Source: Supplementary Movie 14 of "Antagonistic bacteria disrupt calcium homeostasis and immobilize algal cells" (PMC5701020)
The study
The authors grow the green alga Chlamydomonas reinhardtii with bacteria, including Pseudomonas protegens, and test what the bacteria and the cyclic lipopeptides they secrete (orfamides) do to the algae. They also apply pure orfamide A to other flagellate algae.

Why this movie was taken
It is the "before treatment" recording for Euglena gracilis (strain SAG 1224-5/25), a euglenophyte only distantly related to Chlamydomonas. It pairs with a second movie taken after orfamide A (35 µM final). No orfamide A is present here. An 18 µl drop of culture, about 6 × 10^5 cells per ml, lies on an 8-well glass slide and is seen by bright-field microscopy. Single panel, greyscale, no fluorescent marker; the elongated bodies are the algal cells. The drop has depth, so some cells may be out of focus. Scale bar 100 µm (red, lower left). 225 frames; frame interval and duration are not stated, and no clock is printed.

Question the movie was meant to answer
How do untreated E. gracilis cells behave, in motility and shape, as the baseline for comparison with the treated sample?

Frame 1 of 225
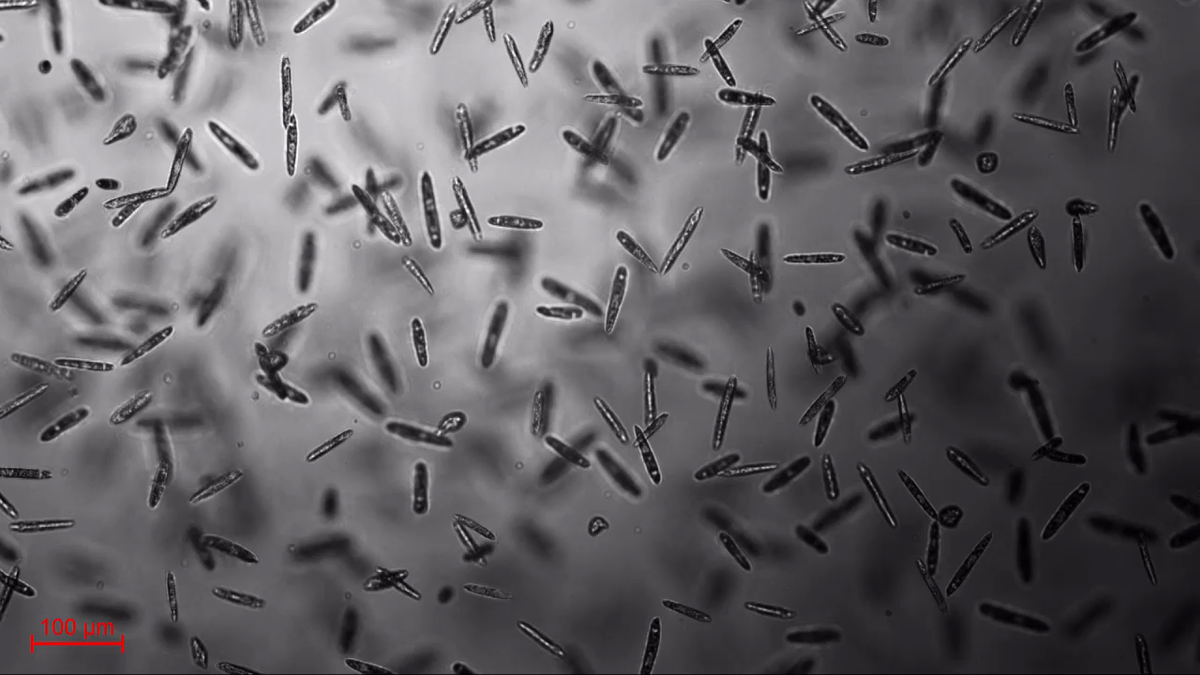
The Euglena gracilis cells in this drop are mostly extended into slender spindles, roughly 40 to 75 µm long, the form the species typically takes when swimming. Their shape is held by the pellicle, a coat of interlocking protein strips beneath the plasma membrane, supported by microtubules. In other work, neighbouring strips slide past one another to let the cell round up or bend (metaboly, or euglenoid movement), while a single emergent flagellum at the anterior end pulls the cell forward as it rolls. Flagella cannot be resolved here. The granular interiors probably reflect chloroplasts and refractile paramylon, the storage glucan.

A minority of cells depart from the spindle: a few are rounded, and some look bent or have a bulbous end, though overlapping cells could mimic this. Such shapes fit metaboly or a brief response to handling, so the untreated baseline already contains some shape variety. Cells point in many directions, with no evident common heading toward light or clustering, and blurred bodies show that they occupy the depth of the drop.

The experiment asks whether orfamide A, a bacterial lipopeptide absent here, alters this motility and shape in a distant relative of Chlamydomonas. One frame cannot show which cells are swimming; displacement in later frames will.

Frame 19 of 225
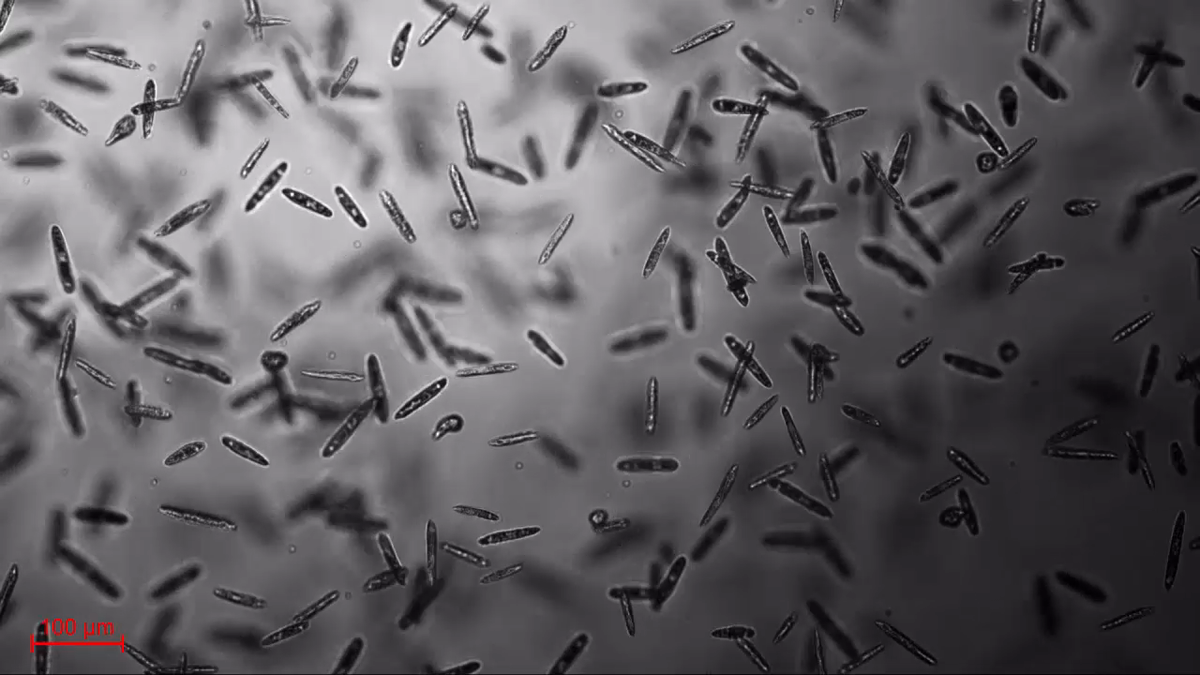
Most of the *E. gracilis* cells are swimming actively while keeping the extended spindle form. Nearly the whole population has rearranged, yet scattered rounded cells, one teardrop-shaped cell and a few spindles hold their positions among the moving ones. Bulk flow in the drop therefore cannot explain the displacement. One spindle in the left part of the drop advances roughly 140 µm over twelve frames, along its long axis on a gently curving path, as expected for propulsion by the anterior flagellum. Cells also pass in and out of focus, so they swim through the depth of the drop.

The stationary cells are probably settled on or adhering to the glass. The rounded ones stay rounded, so they are not caught in a quick cycle of metaboly; they may be resting, stressed by handling or preparing to divide. Some bent or bulbous outlines noted earlier were overlaps, since they separated as swimmers moved off a stationary rounded cell. The untreated baseline is thus mostly motile spindles, with a small immobile fraction.

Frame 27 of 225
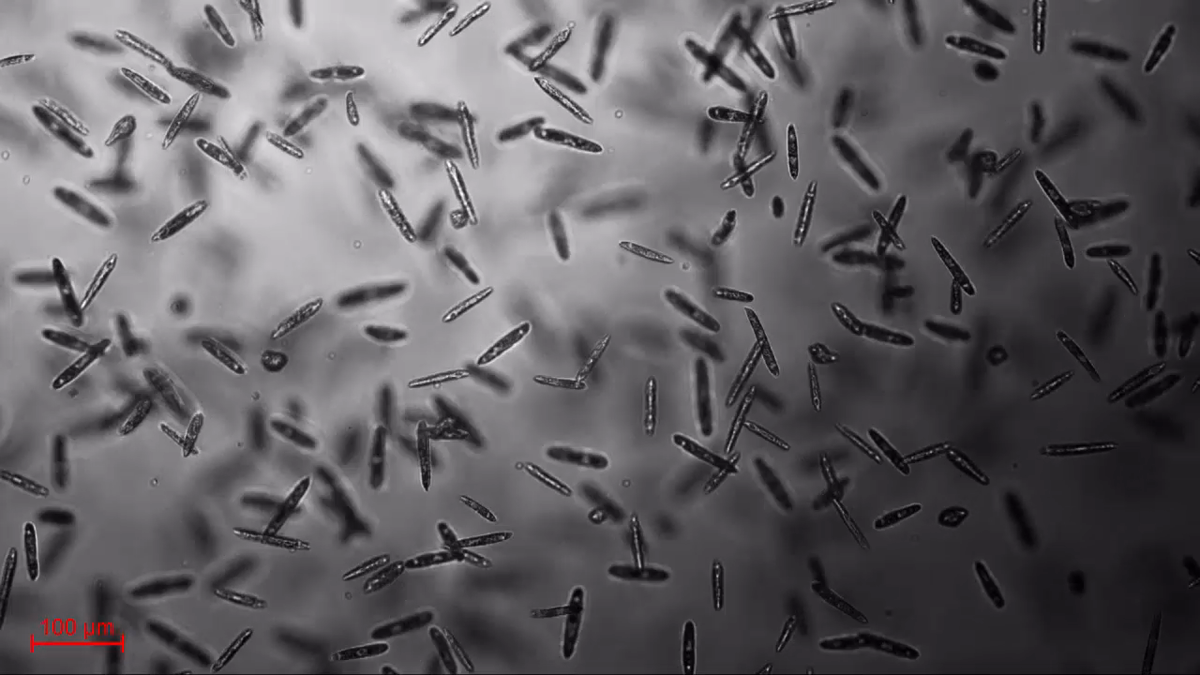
The *E. gracilis* population keeps swimming as extended spindles, and single cells now show how they travel. Three neighbouring swimmers in the upper left of the drop each move steadily along their own heading. The smallest covers roughly 100 µm in eight frames, similar to the earlier swimmer. As it goes, its long axis swings from steep to shallow, back to steep and to shallow again, while the net path stays nearly straight. That wobble fits a body rolling on a helical path, as the beating anterior flagellum is known to drive in this species (PMC8075587); the flagellum and the roll itself remain unresolved. In other work, this rolling serves light-guided steering. Another of the three swings just as regularly and blurs as it swims out of the focal plane.

Several stationary cells are fully extended, sharply focused spindles that keep place and orientation, so extension does not require swimming. Rounded and teardrop cells also persist as before, and no clear spindle-to-round conversion is visible. For the baseline, immobility and rounding should therefore be scored separately.

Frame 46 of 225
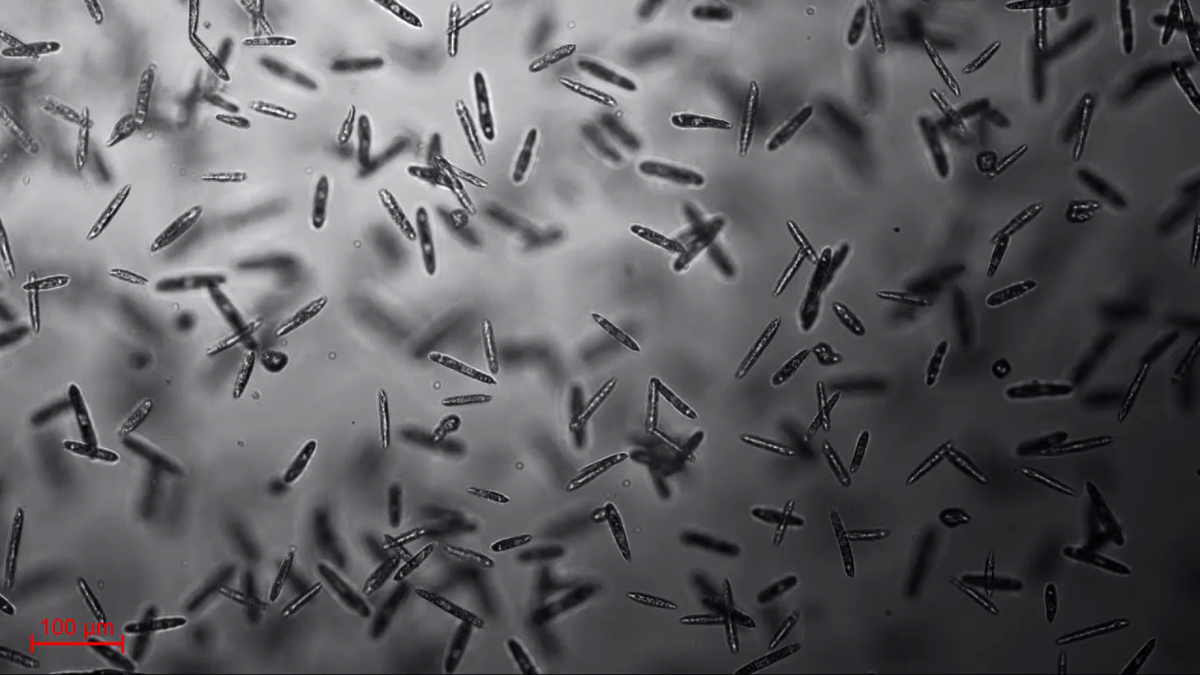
The untreated *E. gracilis* cells keep cruising at steady, individual speeds, and at least one swimmer joins the immobile group. In the left half of the drop, one extended spindle travels nearly straight for roughly 190 µm over sixteen frames, covering a similar distance each frame. A second covers about 200 µm over the interval. Both tilt back and forth as they go, supporting helical rolling. A shorter cell overtakes the second and crosses a stationary spindle without turning, probably passing at another depth.

Nearby, a slender spindle stops by frame 33 and stays put through frame 46, still extended. Cells can therefore settle during recording, probably onto the glass, without rounding up. A small tapered cell instead rocks about one spot, perhaps tethered at one end with its flagellum still beating. As neighbours leave, a stationary cell with a bulbous end is exposed, so not every such outline was an overlap. Clear spindle-to-round conversion is still absent.

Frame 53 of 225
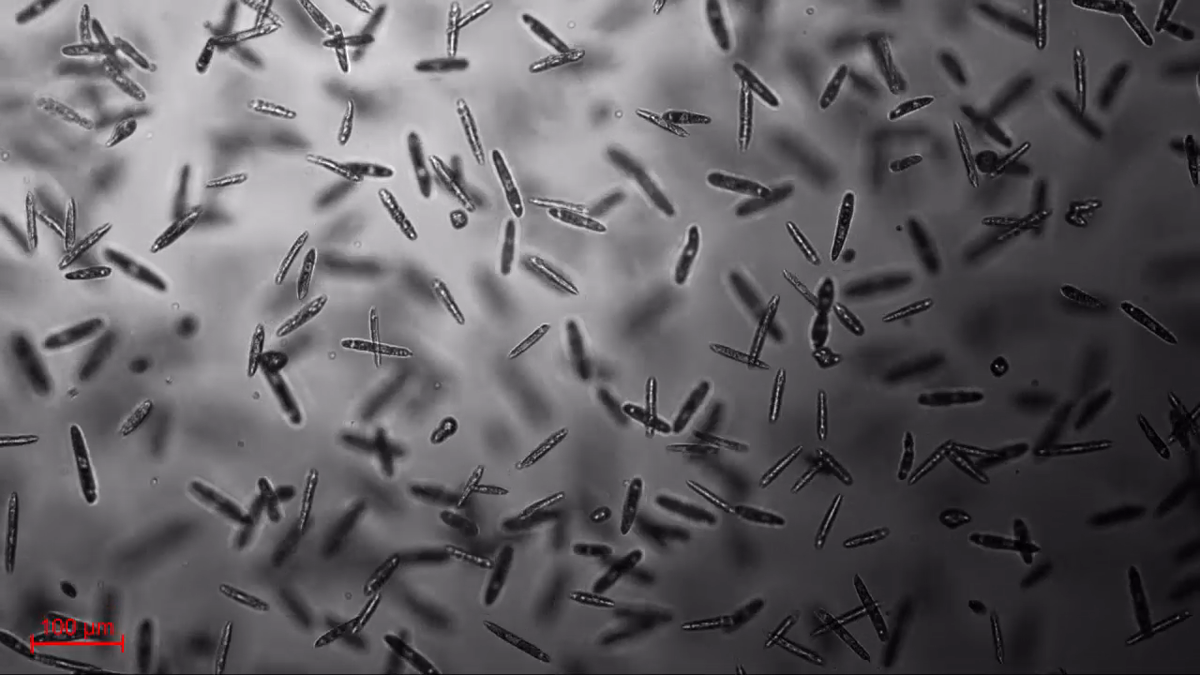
The untreated *E. gracilis* cells are still swimming independently, and this interval shows how widely their speeds differ. Near the dark rounded cell in the left part of the drop, one spindle leaves toward the upper right and another passes the rounded cell going the opposite way, each covering roughly 100 µm in seven frames. A third, also beside the rounded cell, advances only about 30 µm while its axis tilts over and back, so it probably still rolls but gains little ground. Weaker flagellar thrust, drag near the glass, or swimming partly along the depth of the drop could explain this. Unrelated swimmers share the same large and small steps, so these probably reflect uneven frame timing rather than pauses.

The rounded cell keeps its place as the spindle crosses it, consistent with attachment or a different depth. On the right, a stationary, contorted cell opens from a compact to a more lobed outline, possibly slow metaboly or turning in place. No swimmer clearly rounds up.

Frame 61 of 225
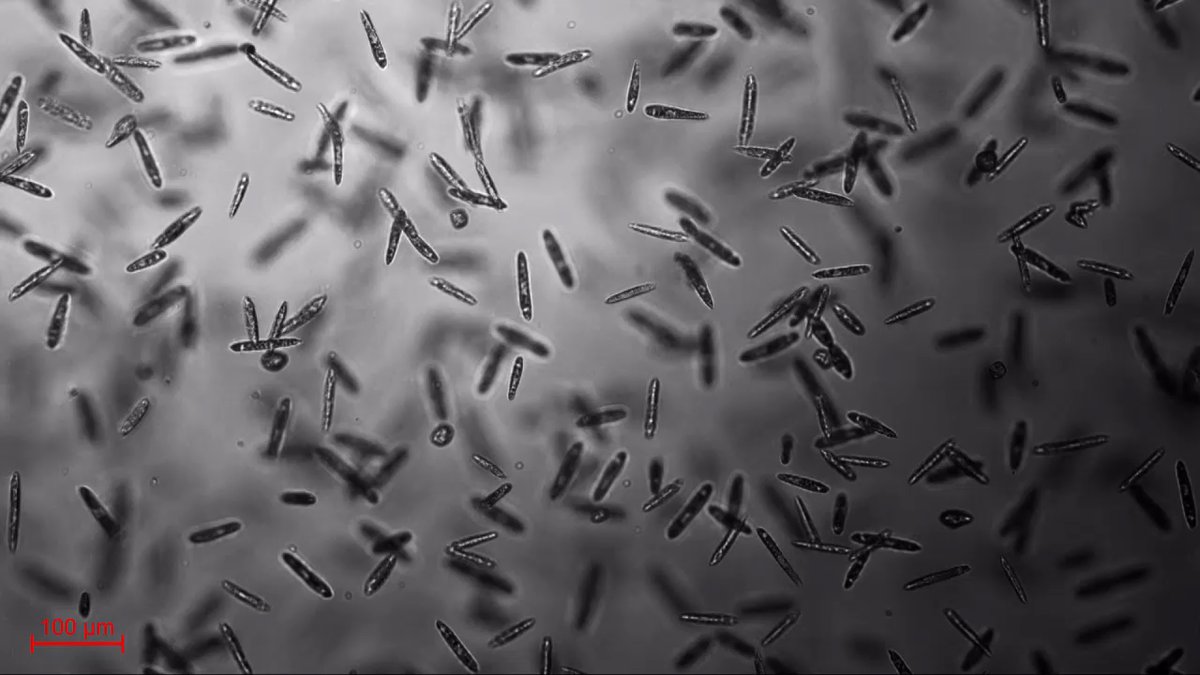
The untreated *E. gracilis* cells show that a cell fixed in place can still be active. The slender spindle that had settled by frame 33, between the teardrop-shaped and dark rounded cells, now swings steadily through about 60° while its upper end stays put and its lower end sweeps round. That supports tethering, presumably to the glass, with the flagellum or body movement supplying the torque; a drifting or merely settled cell would not turn about one fixed tip.

Nearer mid-drop, a stationary cell with a knob and a stalk, about 40 µm long at frame 53, draws the stalk in and becomes a round body of about 25 µm. It stays in focus and in place. The knob was narrower than the round body, so viewing the same shape end-on would not give this outline; metaboly, with the pellicle strips sliding, is the likelier cause.

Free swimmers keep pace: one spindle travels about 120 µm in eight frames, nearly straight with little tilt, and passes the dark rounded cell undisturbed. The slow swimmer there again advances only about 30 µm while tilting back and forth. Another spindle slows as it nears this group, perhaps settling. No swimming spindle visibly rounds up.

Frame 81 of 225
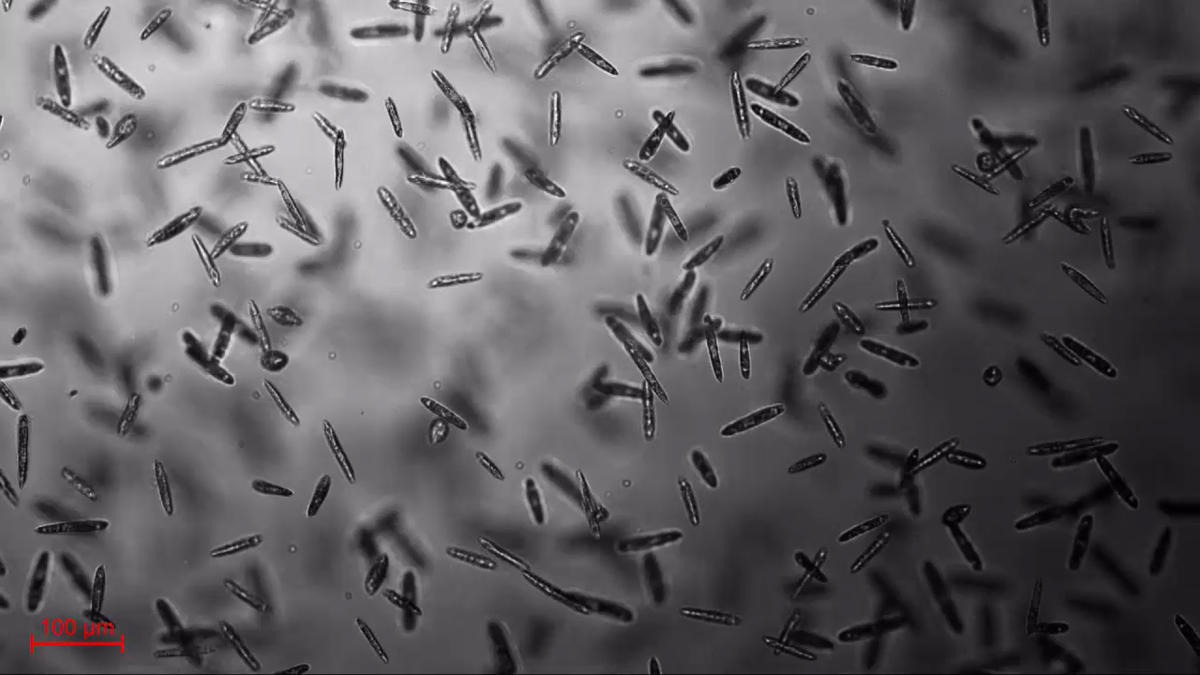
One settled *E. gracilis* cell now changes shape in place, one of the clearest cases of metaboly so far. It is the extended spindle that had lain motionless beside the dark rounded cell since the first frame. From about frame 64 one half swells while the other stays as a tail, and by frame 79 the cell is a lemon with pointed ends, shortened from roughly 60 to 40 µm. Because it widens while staying in focus, tilting alone does not explain this; sliding pellicle strips probably let the same volume fit a shorter body. Once compact it comes free and turns, its axis swinging by up to about 90° from one frame to the next. A settled spindle can therefore round partly and become mobile again.

The round cell nearer mid-drop, which had drawn in its stalk, lengthens to a teardrop of about 30 µm, so its rounding was not final either. The tethered spindle sweeps roughly 100° further about the same fixed end. Two other settled cells pivot more slowly in the same sense, one of them attached at the dark rounded cell, perhaps reflecting a shared flagellar handedness, or weak flow. Free swimmers stay extended, so the shape change seen here belongs to cells on the glass.

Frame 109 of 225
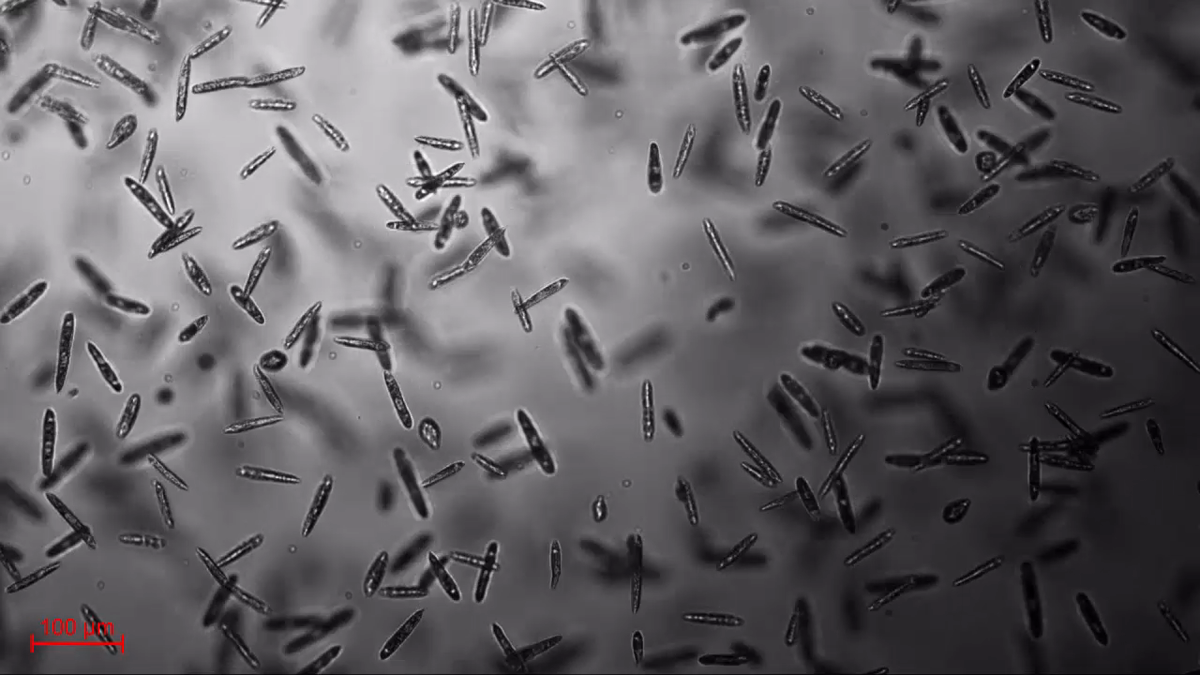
The *E. gracilis* cell that had become a lemon is mobile, and it lengthens again. Up to about frame 95 it turns over and over beside the dark rounded cell at roughly 40 µm, its axis changing by large angles between frames, so its flagellum is probably beating. By frames 100–101 it is about 50 µm long and has a tapered end. It then passes under two crossing spindles, creeps away and by frame 109 comes to rest some 110 µm from its compact stage, beside another settled spindle. Its shortening was therefore at least partly reversible: metaboly, not a permanent rounding.

The immobile group is growing. About twice as many cells hold still in this interval as during the first 80 frames, nearly all of them extended spindles, and the glass specks stay equally sharp, so a focus shift does not explain it. Between the teardrop and dark rounded cells, one spindle creeps roughly 30 µm, then holds position from about frame 90, still extended. The tethered spindle pivots a little further. Teardrop and dark rounded cells keep their places as swimmers cross them.

The rest of the population keeps rearranging as extended swimmers, with no general rounding.

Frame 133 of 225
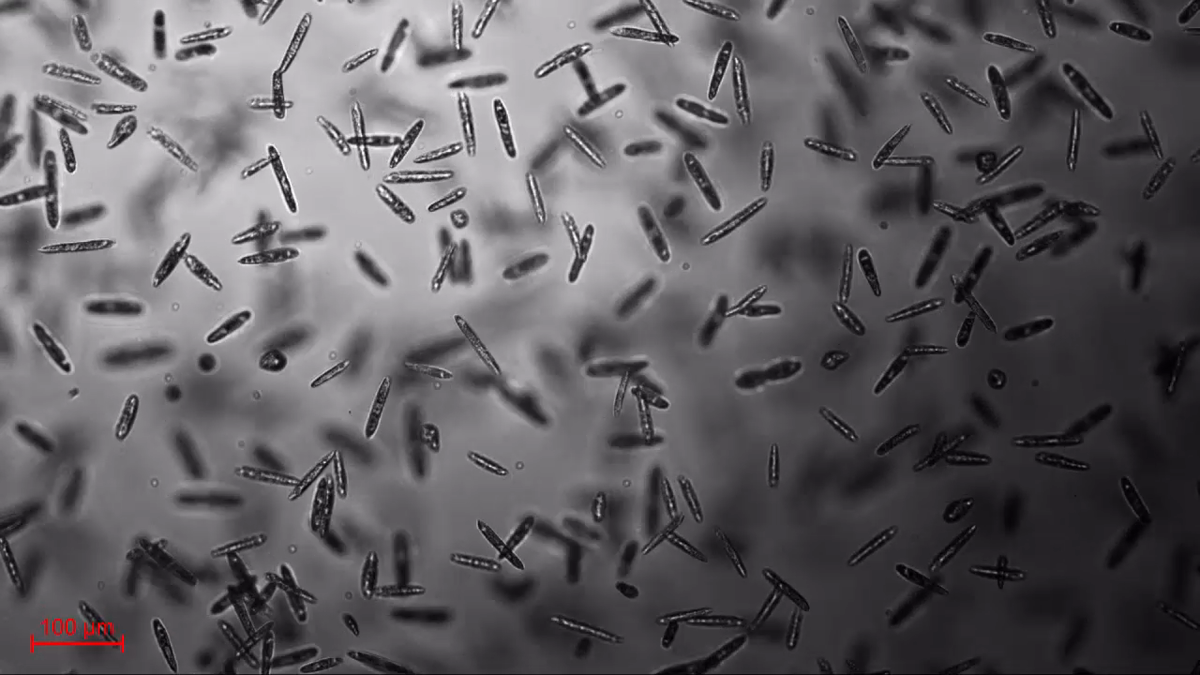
The untreated *E. gracilis* population keeps swimming while more cells settle in the extended form. Just beside the teardrop-shaped cell, a steep spindle creeps roughly 25 µm and pivots to a diagonal by about frame 121, then holds place and orientation through frame 133. It looks somewhat longer once parked, so it has probably come to lie flatter against the glass. The former lemon-shaped cell now lies still at about 50 µm, its end almost touching a stationary neighbour, so it has kept its regained length. The teardrop cell is undisturbed as swimmers pass over or against it.

Toward the right, a dumbbell-shaped body shifts about 55 µm over the interval, far slower than free swimmers, and leaves a small compact cell it had been overlapping. The dumbbell can be followed back to about frame 46 and has kept the same waist between two equal lobes, each about 35–40 µm, as it slowly turned. A bulge of metaboly would travel along the cell or fade, so two cells joined end to end are likelier, perhaps daughters late in division. Metaboly of one cell is not excluded.

Farther right, the folded cell noted at frame 53 is still fixed in place. No swimmer clearly rounds up.

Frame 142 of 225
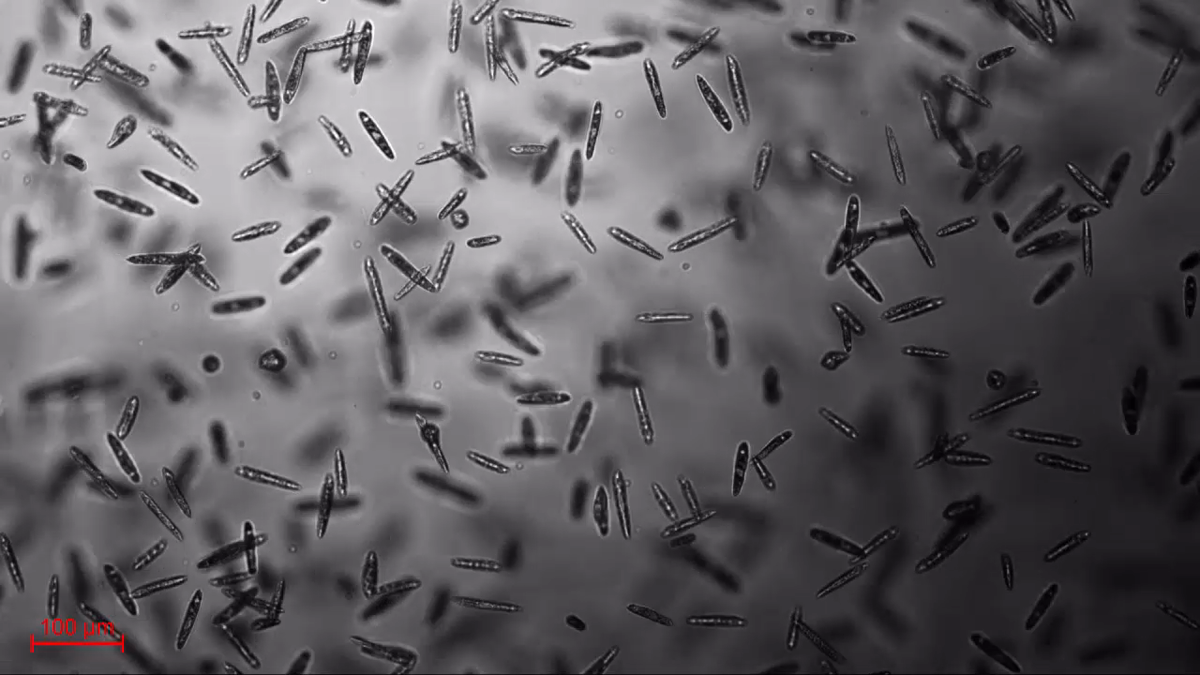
The untreated *E. gracilis* cells keep swimming steadily, and their headings remain independent. To the right of the dark rounded cell, several spindles meet: over nine frames a long one covers roughly 120 µm, its axis tilting over as it goes, while a smaller one covers about 110 µm and ends crossing another. None rounds up on meeting, and they probably pass at slightly different depths.

Just above them, a sharply focused spindle creeps only about 30 µm while pivoting some 45°, ending crossed over a stationary neighbour. It keeps its full length, so it is probably moving weakly near the glass. Above the dark rounded cell, another swimmer shortens from about 60 to 40 µm by frames 138–139 and is back to about 60 µm at frame 142, now on a new heading. It does not widen meanwhile, so the cell probably tipped into the depth as it turned, and metaboly is unlikely.

The dumbbell-like body is now short, upright and blurred. It had looked just as short around frames 85–89 and lengthened again with its waist intact, so tilting explains this outline too. The teardrop and dark rounded cells stay fixed, and no swimmer clearly rounds up.

